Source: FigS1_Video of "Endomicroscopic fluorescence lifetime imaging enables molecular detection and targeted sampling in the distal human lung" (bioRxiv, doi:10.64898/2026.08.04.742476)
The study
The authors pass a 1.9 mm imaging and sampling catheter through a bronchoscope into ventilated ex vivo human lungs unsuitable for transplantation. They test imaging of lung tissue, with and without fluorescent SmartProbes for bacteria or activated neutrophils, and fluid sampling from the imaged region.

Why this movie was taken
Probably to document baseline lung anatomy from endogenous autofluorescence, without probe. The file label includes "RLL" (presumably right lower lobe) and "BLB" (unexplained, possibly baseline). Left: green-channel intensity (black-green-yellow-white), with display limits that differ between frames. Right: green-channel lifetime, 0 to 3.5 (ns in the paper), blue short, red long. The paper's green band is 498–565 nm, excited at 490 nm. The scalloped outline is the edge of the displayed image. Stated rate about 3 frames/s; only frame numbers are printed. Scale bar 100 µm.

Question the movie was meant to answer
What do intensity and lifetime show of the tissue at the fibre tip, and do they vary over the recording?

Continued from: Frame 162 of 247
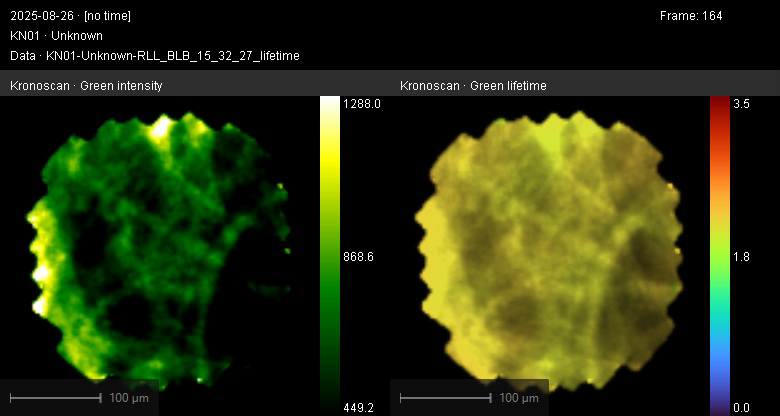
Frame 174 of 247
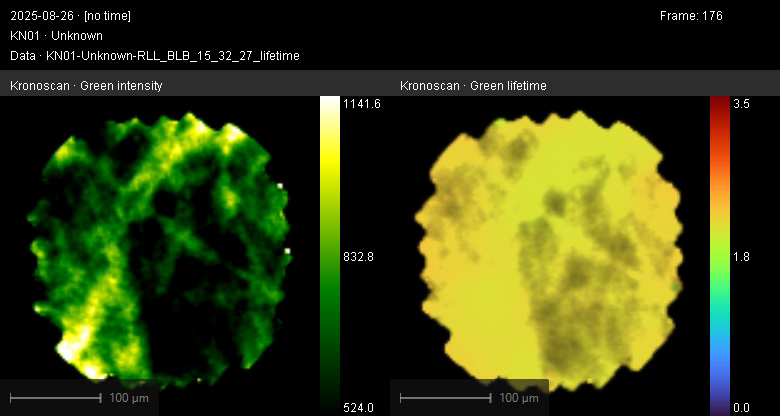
The alveolar tissue keeps advancing the same way, and the lacy mesh behind the rim gives way to an airspace about 130 by 180 µm, the size of an inflated alveolus. The rim strand and the dense tissue on the opposite side shift together by about 40 µm over 3–4 s without a pause or return swing. A final, larger step, arriving about one breath after the previous spurt, takes the rim and earlier airspace largely out of view. Bulk sliding at matched pace suggests the tip is slipping across the septa, with breathing supplying the larger steps.

The mesh truly dims, fading most after the display floor has nearly levelled off. Only faint branching strands remain, so the "sheet" was probably a thin septum or alveolar floor receding from the tip. Denser septa now form a band along the airspace.

Lifetime stays near 2.1 ns. The short-lived zone that had followed the stem fades, and another, near 2.0 ns, lies along the incoming upper tissue. It shifts less than the septa beneath it, but tissue is now moving faster than the averaged lifetime panel can follow, so tissue and tip origins cannot be told apart here.

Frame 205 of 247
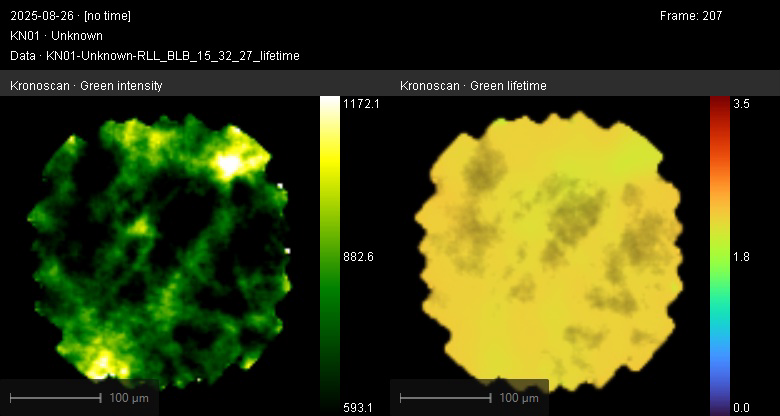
The alveolar tissue slips abruptly once more, then reorganises almost in place, probably as septa refold or settle against a wedged fibre tip. Within about 1.7 s the dense septal band disappears, and a thin septum 15–20 µm wide now borders a lower airspace about 130 µm across. Afterwards a central branching point stays within roughly 15 µm for about 9 s while its surroundings change.

The change is not steady. It is concentrated in a second burst at about frames 190–193, some 17 frames after the first slip, as expected of the next breath. In that burst the lower airspace breaks up, the whole field brightens, dark spaces included (floor near 545 to 650), and the branching point rises from about 800 to above 1000. More tissue has probably been pressed into the depth of view. The field then fades slowly until, at the end, a diagonal septum separates two spaces some 60–90 µm wide, perhaps partly compressed alveoli or folds.

Lifetime rises slightly to about 2.14 ns, and a brighter marginal zone remains shorter, near 2.05 ns. This zone hardly moved when the septa slipped and has since outlasted the averaging time, so here a tip-fixed contribution is more likely than matrix composition.

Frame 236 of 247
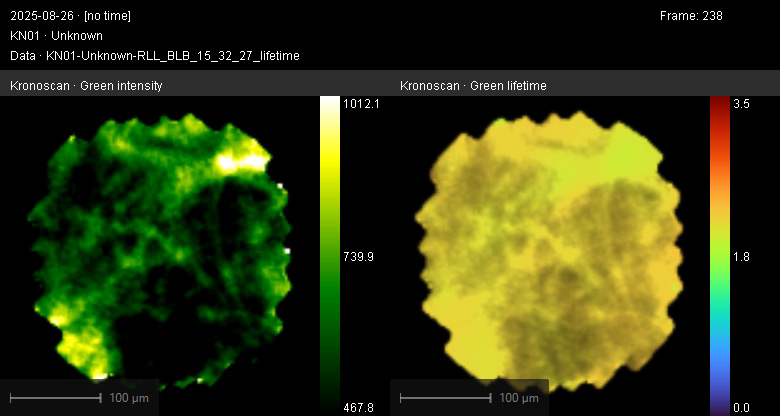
The alveolar tissue rearranges in two short bursts separated by rest, at about frames 207–211 and 226–229. They are some 17–18 frames apart, so each is probably one ventilator breath. In the first, scan streaks record the motion and the whole field drops by about a fifth (floor near 600 to 477), dark spaces included, as if tissue lifted off the tip. A branching point then holds within about 10 µm for some 8 s. Between bursts the septa hardly move, which fits a tip carried with the lung and disturbed only at one phase of each breath.

A septal band beside the branching point brightens over several seconds, then thins within about 1.7 s during the second burst. Pressing, then lifting or stretching, could do this, though a changing depth could look the same. As the band fades, two airspaces about 110–150 µm across open, one under an arched wall. Strands roughly 5–10 µm wide fan across them, probably elastic fibres in thin or deeper septa. Little then moves.

Central lifetime stays at about 2.13 ns despite the large fall in signal, which argues against a strong count-rate effect. The marginal zone stays shortest, near 2.0 ns, at the same field position while its tissue pattern changes, so a tip-fixed contribution remains likely.

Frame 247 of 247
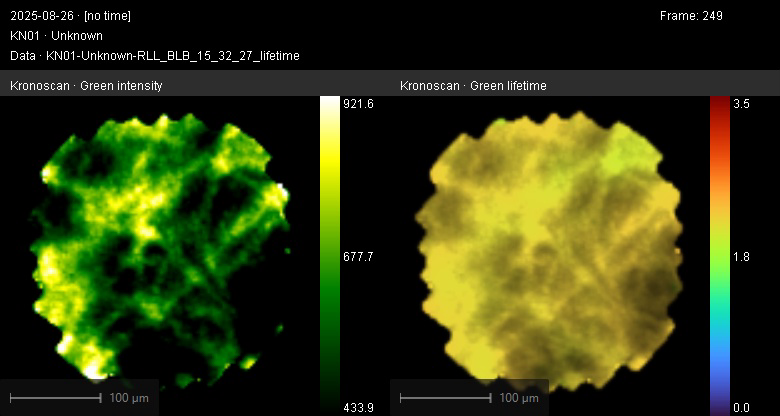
The alveolar tissue lies almost still for nearly 2 s, then gathers around the anchored branching point over the last 2 s, probably as septa fold or press against the tip. The burst starts at frame 243, about 17 frames after the last one, so the same breathing rhythm that swung the septa at the start probably drives it. The point holds within about 10 µm while the tissue around it truly brightens, first in a compact patch nearing 1000, then as a broader, slightly dimmer sheet. Two larger airspaces break into several smaller ones. A septum 20–30 µm wide appears along one side, and signal beyond it drops out. Compression or a change in lung volume could do this, as could a tilted tip; the recording ends before any return.

The brightened centre stays near 2.1 ns, fitting more matrix in view rather than a new fluorophore. The marginal zone remains near 2.0 ns although its tissue dims and changes, favouring a tip-fixed contribution over count rate.

Across the recording, then, intensity follows anatomy, contact and breathing, while averaged lifetime stays within about 2.0–2.45 ns. Only the short-lived rim and stem seen around frames 80–162 moved with their tissue, and even that difference cannot be assigned securely to a molecule.

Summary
The distal lung is a set of air-filled alveoli divided by thin septa, whose elastin and collagen stretch and recoil with ventilation. Elastin probably supplies most of the green autofluorescence here (PMC7202624, PMC9951616).

From 0 to about 20 s, the fibre tip met diffuse septa around airspaces roughly 90–150 µm across. The septa swung to and fro, and the whole field brightened and dimmed, with a period of about 17 frames (5.7 s, 10–11 per minute). Ventilation is the likely driver; other donor lungs imaged this way were ventilated at 12 per minute (PMC9951616).

At about 20–22 s, when the next breath was due, brighter tissue appeared, probably with catheter advance or firmer contact. It resolved into a strand meshwork, likely elastic fibres, with gaps that then opened into airspaces. By about 34 s the tissue was a mottled sheet with a curved rim. The large swing was gone, but the rhythm persisted: first as small dips in brightness and micrometre-scale back-steps, then as spurts that advanced the rim. From about 59 s, bursts about 17 frames apart rearranged septa around a nearly anchored branching point, filling and reopening airspaces. Several small spaces remained at about 83 s.

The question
The movie answers this partly. Intensity clearly shows septa, strands and airspaces (frames 26, 63, 131, 247) and varies strongly as tissue moves and contact or depth changes; the display ceiling ranges from 368 to above 1000. Lifetime is far more uniform, and the lifetime panel appears to average about 15 frames (5 s), so it cannot follow a breath. Its field median falls from about 2.4 ns to about 2.1 ns, probably abruptly at the counter gap near 21 s, and in dark spaces almost as much as in strands. Two small short-lived patches, which shared one early slip of about 20 µm and then stayed fixed, no longer stand out after that gap, suggesting material on the tip. A short-lived rim and stem (about 2.0 against 2.1–2.2 ns, frames 80–162) moved with the tissue, but a later marginal zone did not. Without calibration, a ventilation trace or histology, these differences cannot be assigned to molecules, and "baseline, no probe" remains presumed.

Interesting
1. Lifetime shortens by about 0.3 ns when brighter, fibrous tissue arrives. A larger elastin share would fit, since elastin-like decay in lung is shorter than that of free flavins (PMC13155838), but a shift in dark spaces too leaves background or an instrumental change open. I am confident of the shift, not of its cause. Test it with a lifetime reference before and after repositioning, unaveraged decays, and second-harmonic imaging with elastin staining of the same site.

2. Breathing never disappears; only its effect changes, from swings of tens of micrometres to a faint ripple and then to ratchet-like steps. The tip may wedge and move with the lung, slipping only when a breath overcomes friction. Confidence is high for the rhythm, moderate for wedging. Record airway pressure and tip force during imaging, with planned ventilation pauses.

3. The rim and stem are shorter-lived than the neighbouring sheet and keep that difference as they drift. In the first frame of a later recording, apparently from the same lung but possibly with probe, septal strands were also shorter-lived than the spaces between them. Denser elastic fibre is a plausible cause. Confidence is low to moderate. Image one strand at several field positions, then stain it for elastin and collagen.

